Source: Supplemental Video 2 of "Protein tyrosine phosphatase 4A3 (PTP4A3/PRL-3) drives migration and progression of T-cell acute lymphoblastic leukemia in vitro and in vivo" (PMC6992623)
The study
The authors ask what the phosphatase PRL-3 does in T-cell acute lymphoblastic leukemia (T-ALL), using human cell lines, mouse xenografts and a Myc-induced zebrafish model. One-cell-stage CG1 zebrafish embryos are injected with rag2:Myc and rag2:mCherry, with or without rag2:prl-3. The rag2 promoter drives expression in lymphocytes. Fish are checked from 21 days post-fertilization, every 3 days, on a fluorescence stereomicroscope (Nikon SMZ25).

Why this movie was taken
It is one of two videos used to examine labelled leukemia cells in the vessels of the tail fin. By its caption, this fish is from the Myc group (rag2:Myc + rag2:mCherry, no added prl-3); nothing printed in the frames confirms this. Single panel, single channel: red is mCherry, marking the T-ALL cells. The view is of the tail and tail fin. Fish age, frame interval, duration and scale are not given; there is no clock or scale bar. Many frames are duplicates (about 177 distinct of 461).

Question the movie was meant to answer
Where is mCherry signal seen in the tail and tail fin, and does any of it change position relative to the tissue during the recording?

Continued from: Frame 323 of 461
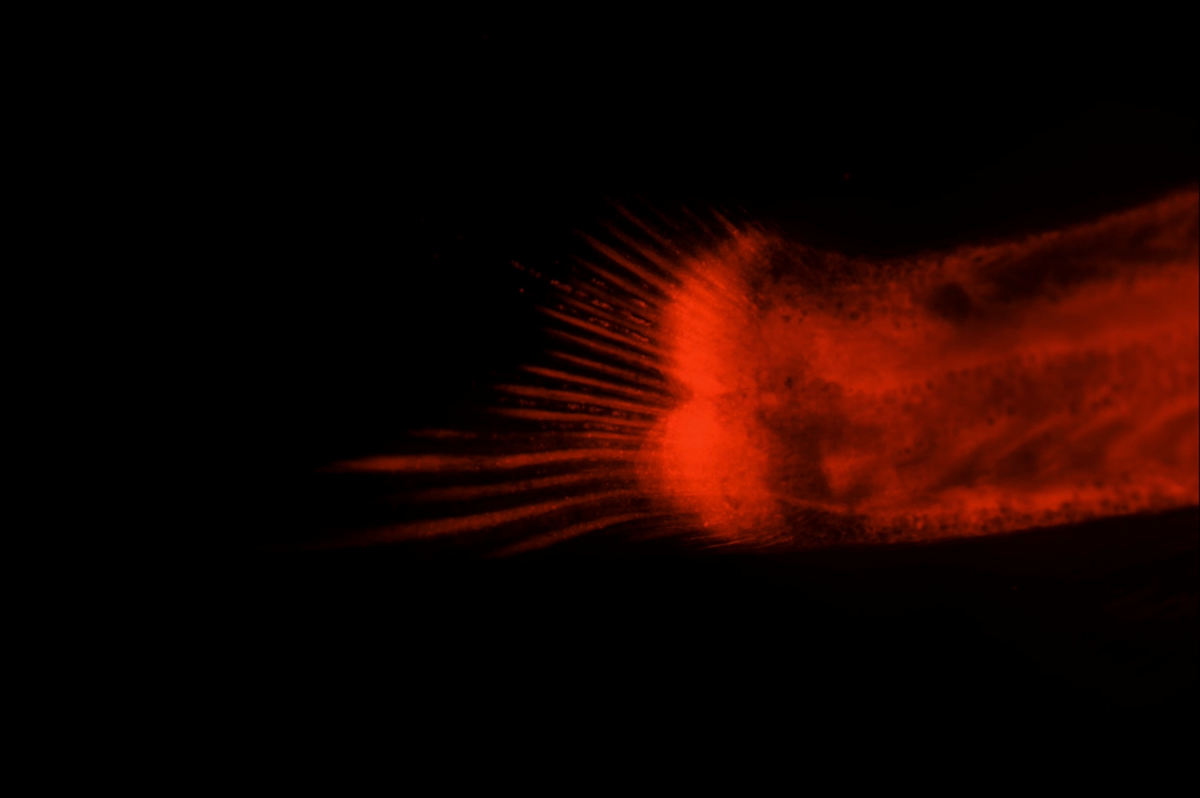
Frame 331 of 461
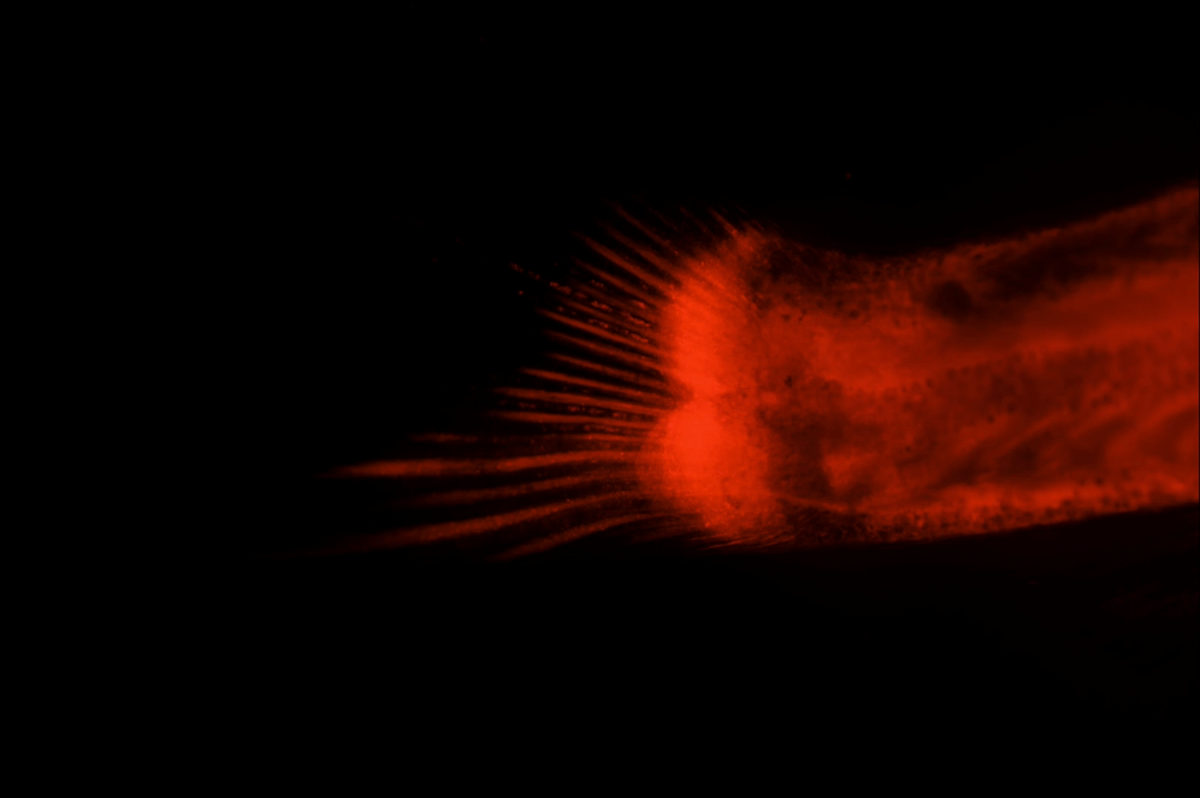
The tail is still settling by small amounts and takes its labelled tissue along. The rays shift further ventrally, more at the tips than near the base, while the near-trunk stalk and the large dark spot rise slightly dorsally. The fin base hardly moves, so the whole tail is again pivoting, now about a point close to the fin base. That fits the body easing into position; a simple sideways shift of the stage would move all parts the same way.

The granules in the dorsal and central gaps, and small puncta on the ventral rays, keep their places relative to the rays. The long ventral ray also keeps its dim stretch between two brighter ones. That fixed pattern favours ray autofluorescence or stationary infiltrate over a moving stream of T-ALL cells, although uneven focus could contribute. No punctum travels along a ray, so sparse or fast circulating leukemia cells remain unresolved.

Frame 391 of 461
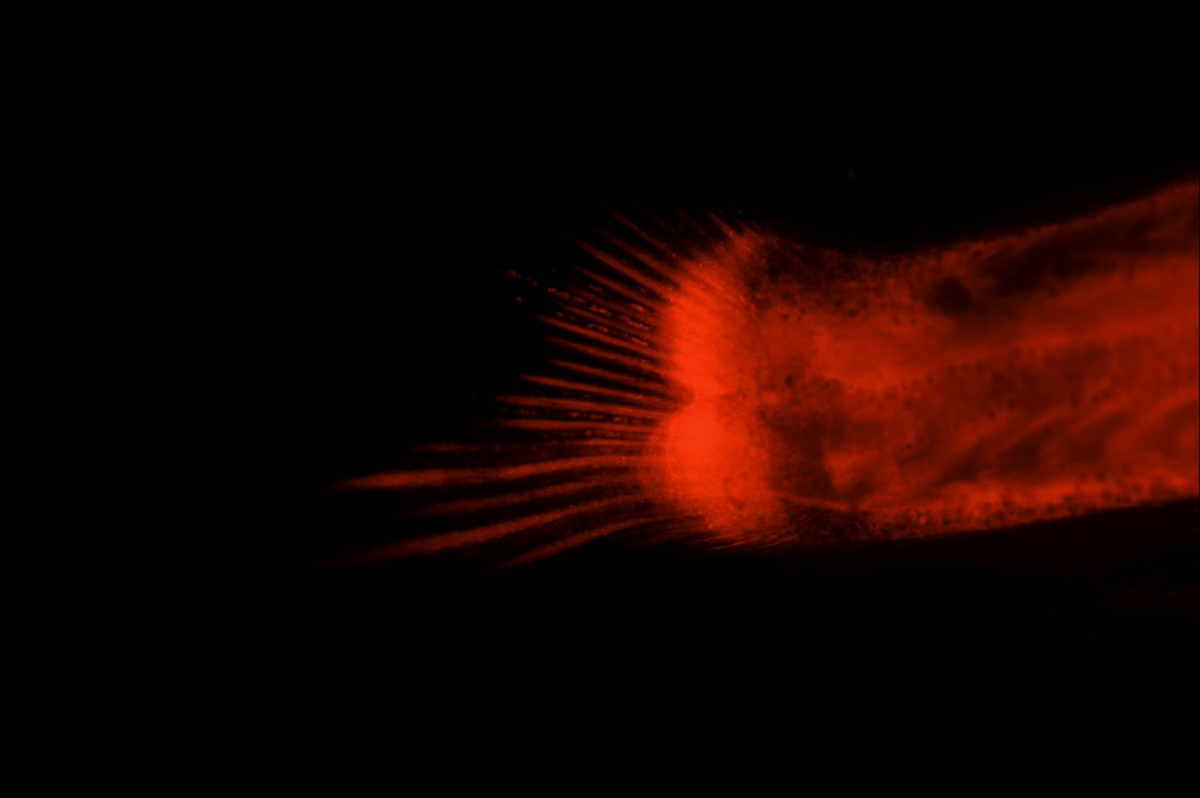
The tail is still relaxing after the disturbance, and the movement is slowing. The rays swing further ventrally, most at their tips, while the near-trunk stalk rises by about half as much and the fin base barely moves. This continues the slight whole-tail pivot. Nearly half of the ray-tip shift is complete by frame 341 and most of the rest by 361, with only small wavering afterward. A decelerating movement with no large reversal fits passive settling of the body and fin in water better than repeated muscle-driven beats.

The labelled material rides along. The dorsal clusters, the isolated punctum and the row between the two central rays keep their places relative to neighbouring rays, as does the dim stretch of the long ventral ray. Lodged T-ALL cells or fixed autofluorescent cells would both behave this way. Small puncta on the ventral rays shift with their rays, none advances along one and none appears or disappears, so sparse or fast circulating leukemia cells remain unresolved.

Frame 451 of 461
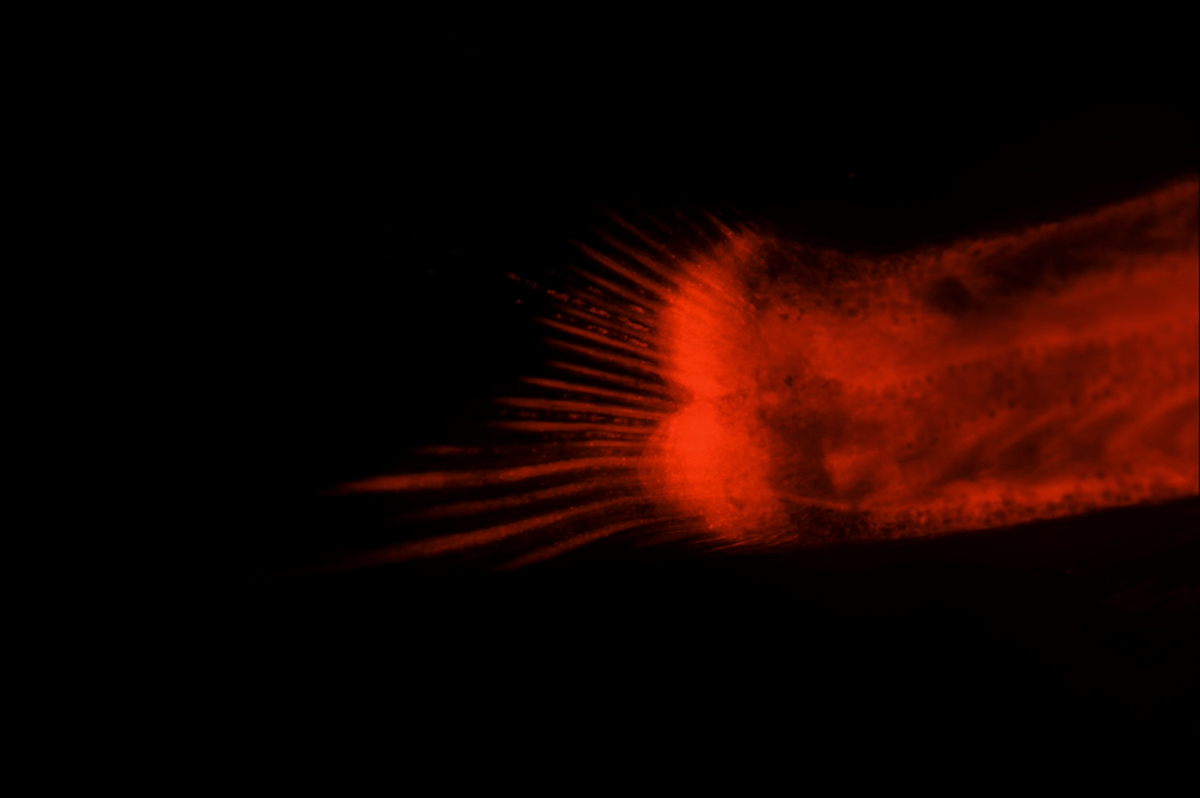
The tail is still easing ventrally after the disturbance, but by much less than in the previous interval. The rays drift slightly further, mostly at their tips, the near-trunk stalk rises a little and the fin base hardly moves. The creep is interrupted only by tiny back-and-forth sways, so it still fits passive settling of the body and fin.

The labelled material goes with the tissue. The dorsal clusters, the isolated punctum, the row between the two central rays and the small puncta in the gap above the long ventral ray keep their places relative to the rays, as does that ray's dim stretch. They therefore behave as T-ALL cells held in tissue or small vessels, or as fixed autofluorescent cells, would. The smallest ventral specks are equally steady, and no new punctum enters the fin. Near the end of the recording, I can trace no labelled cell along a vessel; without a vessel marker or finer time sampling, sparse or fast circulating leukemia cells remain neither shown nor excluded.

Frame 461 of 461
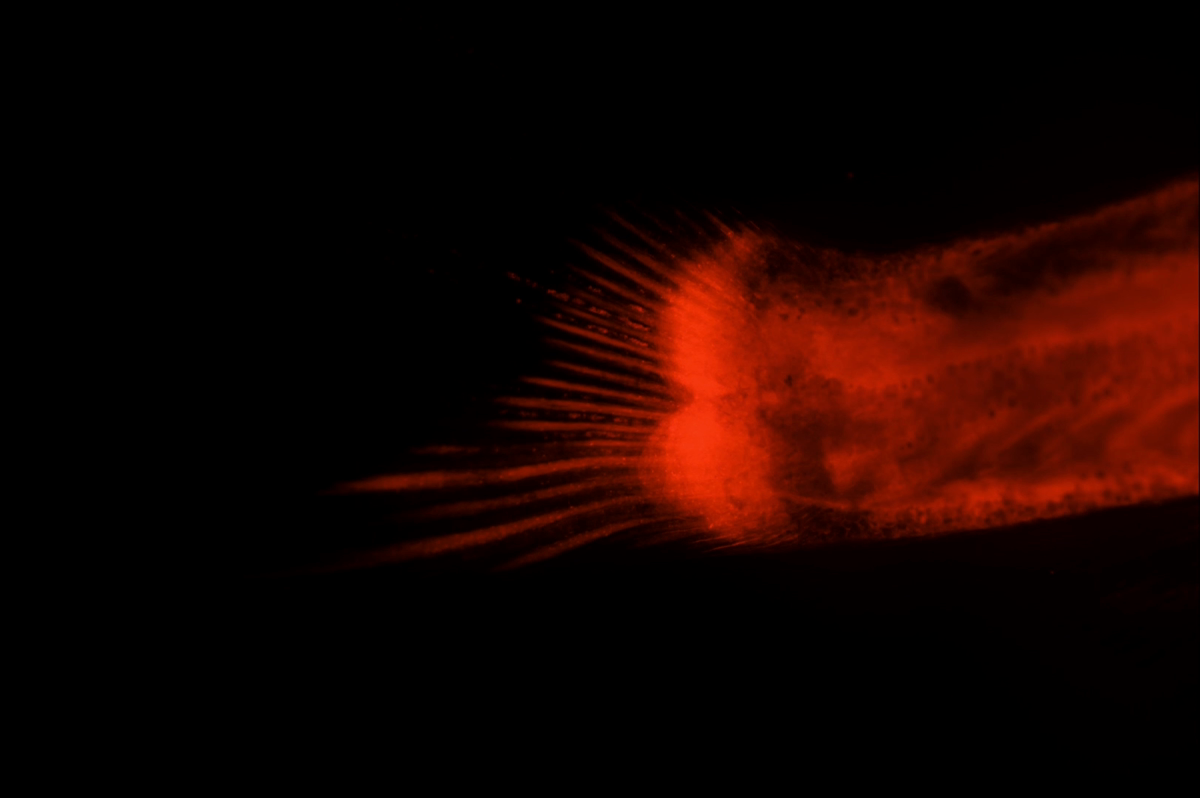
The tail has come to rest, with no resolvable change in the final frames: the ventral creep of the rays is no longer detectable, as expected once a body and fin have finished settling passively.

The labelled tissue is equally still. The dorsal clusters, isolated punctum and central inter-ray row keep their places, as do the fine granules at the ventral edge of the fin base. A thin, continuous strand running from there into the ventral stalk also keeps its shape and brightness. It could be a vessel or a tissue boundary, but no granule or gap travels along it.

Across the sharp parts of the recording, mCherry-range signal is widespread in the tail and fin, and its traceable structures moved only with the tissue. No labelled punctum passed along the fin, its base or a stalk vessel. That fits lodged T-ALL cells or fixed autofluorescence and gives no evidence of leukemia cells in flowing blood; sparse, dim, deep or motion-blurred ones cannot be excluded.

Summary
In this model, rag2-driven Myc transforms T-cell precursors in the thymus, and the leukemia cells can later spread. Here, in a fish without added prl-3 according to its caption, mCherry-range signal is widespread in the tail. It is strongest in two fin-base lobes and continues along the rays and, diffusely, through the stalk. Granules lie in some gaps between rays.

From frame 1 to 283, every granule I could match kept its place relative to the rays, down to the small ventral specks, and no new one appeared in the fin. By 291–293 the tail was swinging dorsally, smeared by its own motion, and by 303 it had swung further. By 313 it was sharp again and about halfway back, with the granules in their original gaps and order. The whole tail then pivoted slowly, rays ventrally and near-trunk stalk dorsally, slowing from about 321 to 451, and was still by 461 without regaining its first pose. This fits a struggle or jolt followed by passive settling.

The matched granules therefore behaved as T-ALL cells held in tissue or small vessels, or as fixed autofluorescent cells. Real durations are unknown, and the picture is renewed only every ten frames (47 distinct images).

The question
Largely answered for what is visible. Signal fills the fin base, rays and tail stalk, with discrete granules between some dorsal and central rays and along ventral rays (frames 1, 130, 211). How much of it comes from T-ALL cells rather than autofluorescence is not shown.

No punctum in the fin changed position relative to the tissue, at rest (1–283) or after the tail moved (313–461). Frames 291–303 are too smeared to judge. In the companion video of a fish with added prl-3, sampled the same way, labelled puncta lie at new places in each image along a stalk vessel, its fin-base branches and loops into the fin. Puncta of that brightness would stand out here even over the fin base, yet no such path appears. So this recording gives no evidence of circulating labelled cells; sparse, dim, deep or motion-blurred ones are not excluded.

One very faint speck in the ventral stalk is the only exception: seen until about frame 80, then about two granule widths nearer the trunk at 181–261. It could be one crawling cell, two objects or debris.

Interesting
First, granules occupy some inter-ray gaps and not others. This could reflect uneven lodging of leukemia cells, or the striped arrangement of fin pigment cells. I am sure of the pattern but not of the cell type. Spectral imaging, mCherry-negative siblings and a vessel reporter would separate these.

Second, the fin base is much brighter than the rays or stalk, and all three glow smoothly. In the companion fish the rays are almost dark and much of the fin-base signal is separate puncta. T-ALL cells might pack the tissue here, but tissue thickness, autofluorescence and unknown exposure settings could also explain the difference. The brightness is certain and infiltration only plausible. Sections stained for mCherry and a T-cell marker, compared with control fish, would test it.

Third, the granules kept their arrangement through the tail's movement. If they are T-ALL cells, they may be adherent or wedged in vessels; fixed pigment cells would look identical. I am fairly confident of the retention, and unsure of its cause. One fish per group cannot show that prl-3 causes the contrast in circulation. Fast imaging of several fish per group, with labelled endothelium and red blood cells, would show whether blood is flowing and whether labelled cells travel in it.

